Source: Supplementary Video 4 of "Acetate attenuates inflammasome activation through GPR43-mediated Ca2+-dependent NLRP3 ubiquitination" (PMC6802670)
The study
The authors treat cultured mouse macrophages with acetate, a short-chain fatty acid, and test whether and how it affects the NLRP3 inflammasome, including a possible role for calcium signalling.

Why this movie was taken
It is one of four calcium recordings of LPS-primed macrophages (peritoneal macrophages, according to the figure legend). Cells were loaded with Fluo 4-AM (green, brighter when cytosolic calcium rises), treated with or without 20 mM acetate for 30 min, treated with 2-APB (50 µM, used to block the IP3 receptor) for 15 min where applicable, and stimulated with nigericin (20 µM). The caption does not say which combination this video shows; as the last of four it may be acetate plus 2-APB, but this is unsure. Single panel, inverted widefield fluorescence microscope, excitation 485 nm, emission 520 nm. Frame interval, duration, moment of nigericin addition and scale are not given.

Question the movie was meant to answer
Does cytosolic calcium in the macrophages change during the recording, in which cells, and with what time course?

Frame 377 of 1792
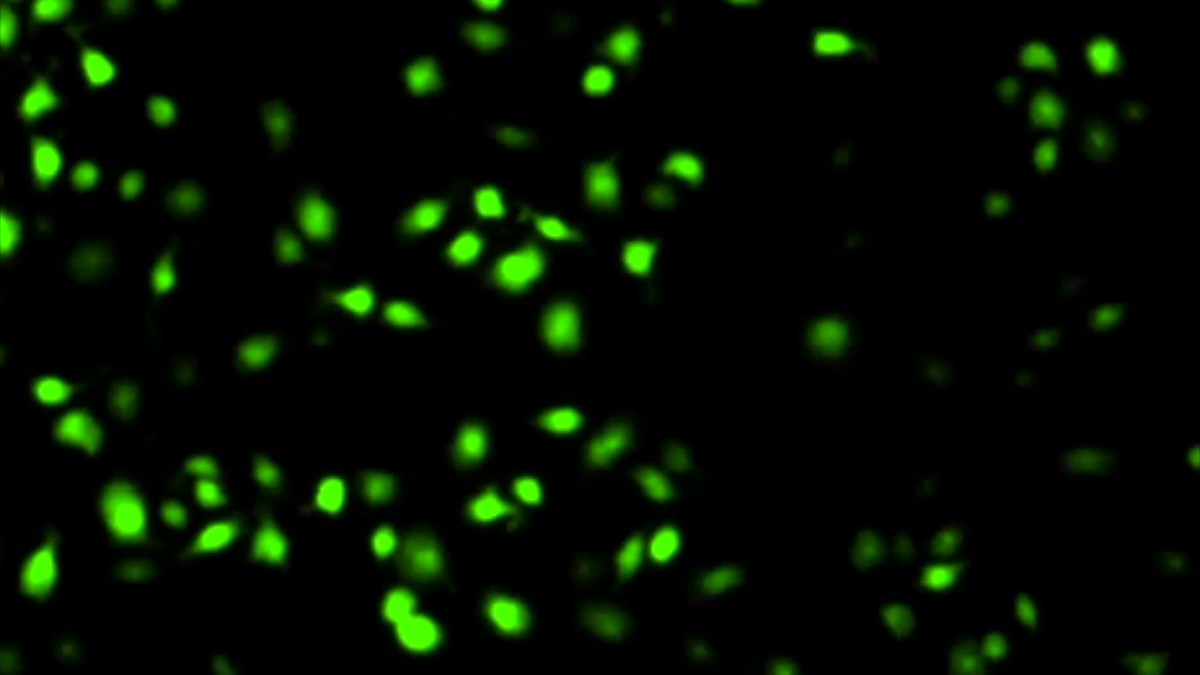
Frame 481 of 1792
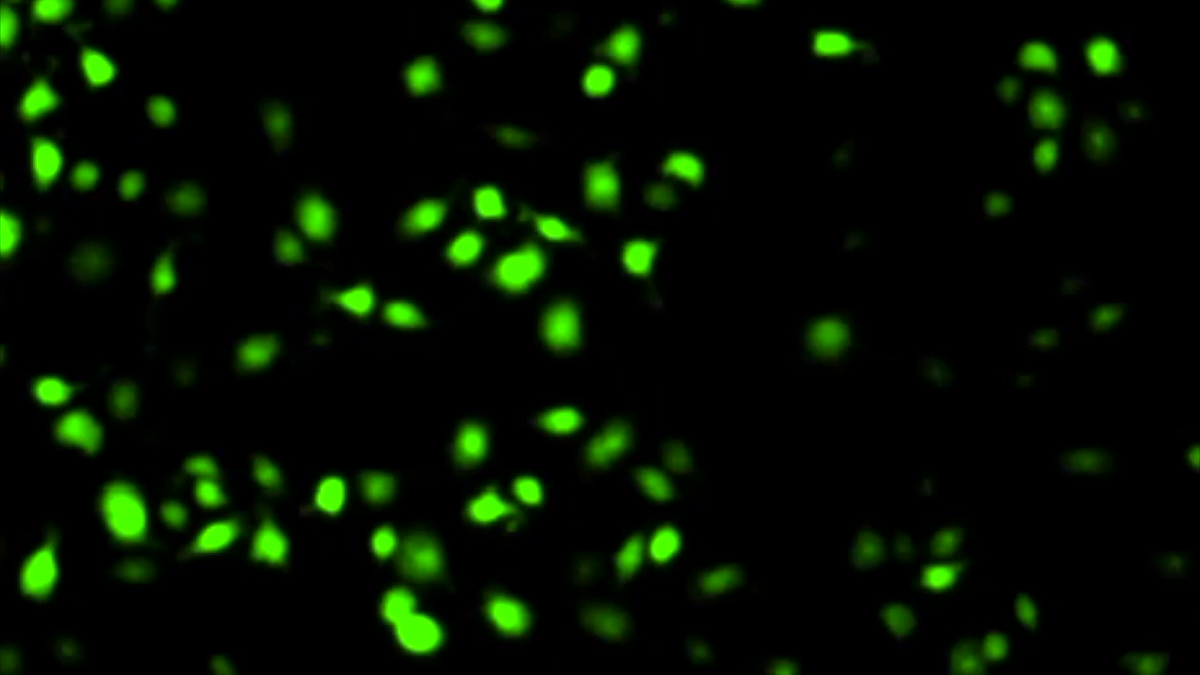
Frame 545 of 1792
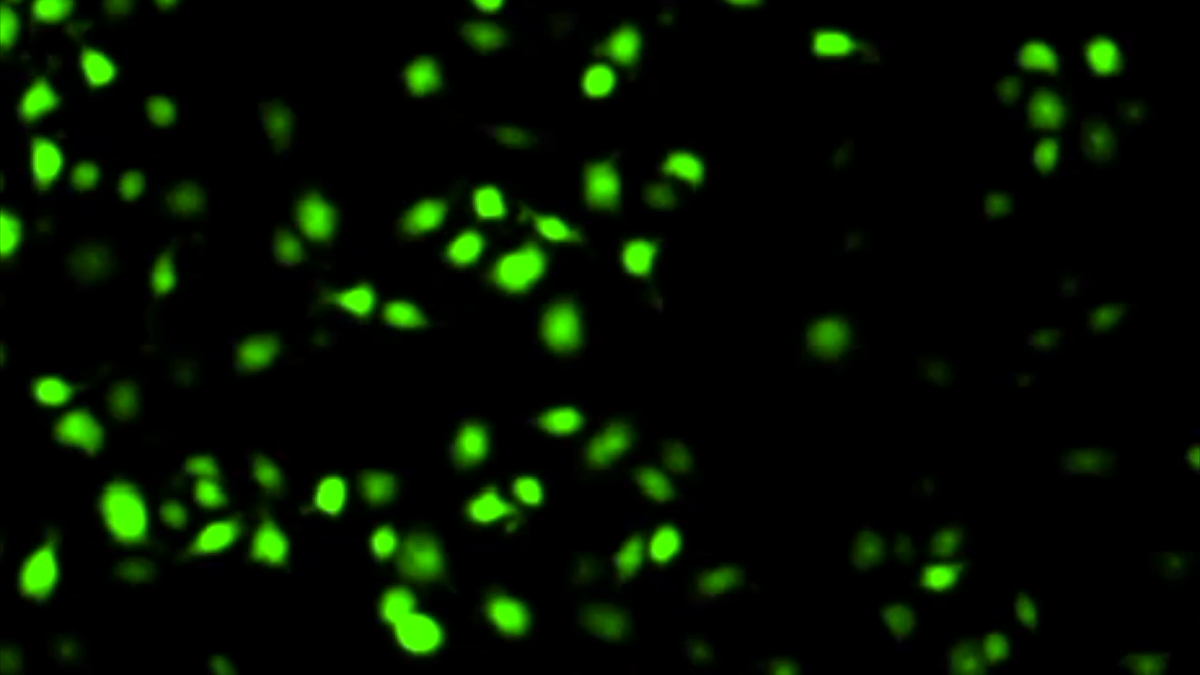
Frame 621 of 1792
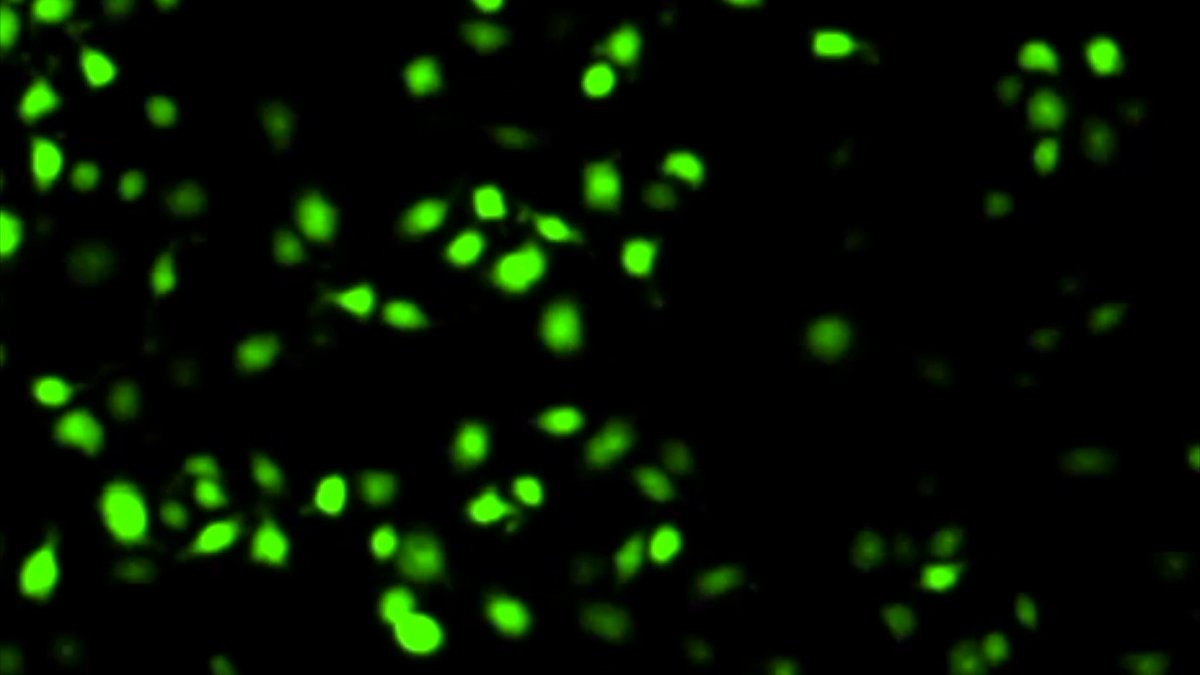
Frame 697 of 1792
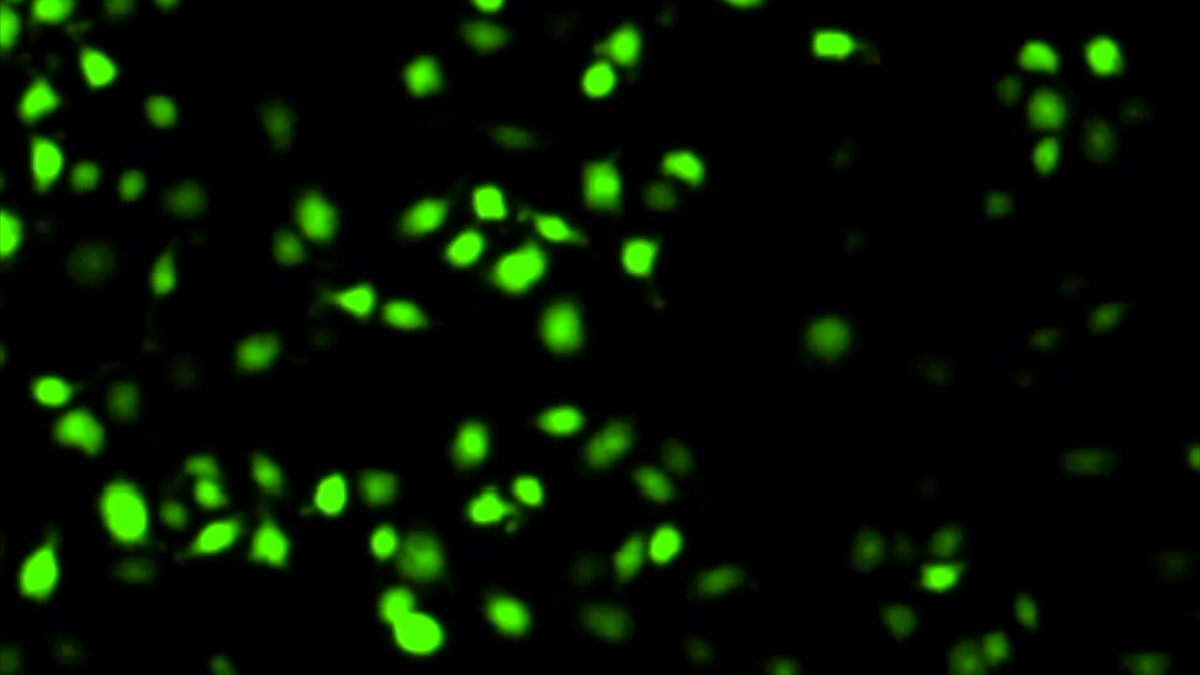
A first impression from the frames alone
Large, sustained nigericin calcium rise despite 2-APB. Seen: the label reads LPS plus 2-APB, and after nigericin is announced almost every cell brightens and most stay bright to the end, without spikes. Known: 2-APB inhibits IP3 receptors and also affects store-operated and some TRP channels. Inference: if IP3-driven release were the main source and the block worked, a smaller or absent rise would be expected, so the sustained phase probably comes from entry by another route, failed clearance or an ineffective block. 2-APB itself could also open some channels. Nigericin shifts cytosolic pH, which can alter Fluo-4 signal, so part of the signal may not be calcium.

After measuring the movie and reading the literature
Calcium-dye signal stays high despite 2-APB
Macrophages given the calcium-channel drug 2-APB still brighten about threefold after nigericin and mostly stay bright, as the paper itself plots, whereas in its other three movies most cells fade, possibly because dye leaks out of them.

In one field of LPS-primed macrophages treated with 2-APB, 75 of 75 measurable cells brighten above 1.5 times baseline after nigericin, with a median peak of 3.03. At the end 62 of 75 are still above half of their peak, and 13 have fallen below it. Nearly half saturate the display, so the flat top is partly clipped, but the 37 unsaturated cells behave alike, ending at 0.91 of peak. Oscillations are nearly absent. The observation stands.

What causes it was not tested. Nothing in these data shows that 2-APB blocked the IP3 receptor, that calcium entered from outside, or that pH left the dye alone. The rise also occurs in all three companion movies, including acetate plus 2-APB. This suggests that IP3-receptor release is not the main source, provided the block worked.

The plateau is seen in this field only. Elsewhere most cells fade, many below their starting brightness: below half of baseline in 19 of 54 (LPS), 53 of 77 (acetate) and 65 of 81 (acetate plus 2-APB), against 3 of 75 here. Without background subtraction the counts are 11, 19, 45 and 3. Meanwhile haze far from cells reaches 14-22 grey levels there and 2.4 here. Falling below baseline as haze grows suggests dye loss more than restored resting calcium, and pyroptotic macrophages are known to lose cytosolic fluorescent proteins (PMC5682879). I put this at about 55%. One cell here was seen to bleb and fade with haze around it. However, the per-cell test did not support it: haze rose more beside a fading cell than beside distant intact ones in 4 of 13 cells here, and in 6 of 34, 32 of 67 and 15 of 55 elsewhere. The test is biased by the fading cell's own glow, so it is not a refutation. Bleaching and differences between wells remain possible. The first reader's proposal of another entry route or failed clearance is therefore neither shown nor excluded.

The paper already plots this. Figure 4e gives LPS+nigericin with 2-APB a rise as large as without it, and Figure 4f shows that curve alone holding a plateau with a late fall. In the passages read, the text uses these panels only to argue that 2-APB reverses the effect of acetate. Sustained, K+ efflux-dependent calcium entry in primed macrophages is known for ATP (PMC5399176).

Left over is a weak suggestion that 2-APB alone delays leakiness. Acetate plus 2-APB speaks against it, having faded early. A membrane-impermeant dye beside Fluo-4 in replicate wells would decide. The finding is real, but ordinary and already in the source.

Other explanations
(a) Entry by another route or failed clearance prolonging true calcium (first reader): compatible with 64 of 75 cells staying >1.5x F0; not tested, needs calcium-free medium. About 25% as the main cause of the difference between movies. (b) 2-APB opening channels itself: signal before nigericin does not rise (58.0, 56.9, 49.4) and acetate+2-APB does not plateau; a later contribution is not excluded. About 10%. (c) Saturation as the cause of the plateau: against, 37 unsaturated cells plateau. <5%. (d) pH effect on Fluo-4: cannot be tested with one dye; acidification is expected to lower its calcium binding (established knowledge). About 10% as main source of the rise. (e) Ineffective 2-APB: not excluded, about 35%; Methods say cells were resuspended in HBSS after the drug. (f) Bleaching in Videos 1-3: in Video 2, 20 of 54 cells stay above half peak under the same light, which argues against uniform bleaching; in Video 3 only 2 of 81 do, so it is not excluded there. (g) Well-to-well differences in loading, exposure or temperature: not excluded.

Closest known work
Nearest: PMC6802670 (opened; source), same data, bar plot and sustained curve. Left as new: only per-cell counts and the possible dye-loss reading, which is untested. PMC5399176 (opened): Fluo-4 in LPS-primed J774A.1 macrophages, ATP gives a store spike then sustained entry needing K+ efflux; nigericin was used in the study but the calcium passages found concern ATP, and no 2-APB was matched. PMC9606686 (opened): nigericin calcium response by Fluo-4 in LPS-primed BMDMs on a plate reader; no 2-APB matched. PMC11219040 (opened): store-operated entry with LPS+palmitate, 2-APB reduced IL-1beta; different stimulus, 2-APB listed at 100 nM. PMC5682879 (opened): pyroptotic macrophages lose cytosolic fluorescent proteins after gasdermin pores; different reporter and stimulus. PMC13345548 (opened, preprint): gasdermin pores admit calcium, nigericin used; no 2-APB matched.

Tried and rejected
Saturation as the cause of the plateau. Label contamination (masked). Oscillations (almost none). Local haze as proof of per-cell leakage: first ring test weak (2.78 against 1.15 at frame 1300, 3.38 against 2.88 at the end); event-aligned test negative (4 of 13, 6 of 34, 32 of 67, 15 of 55). My earlier 'background 0' for Video 4 was a global median at the display floor; haze does rise there, by about 3 grey levels in the left third, and 0.99 was already present at frame 1. The acetate reduction is large in Fig. 4e but modest as fold change in these displayed movies (2.35 against 2.70); display scaling is unknown.

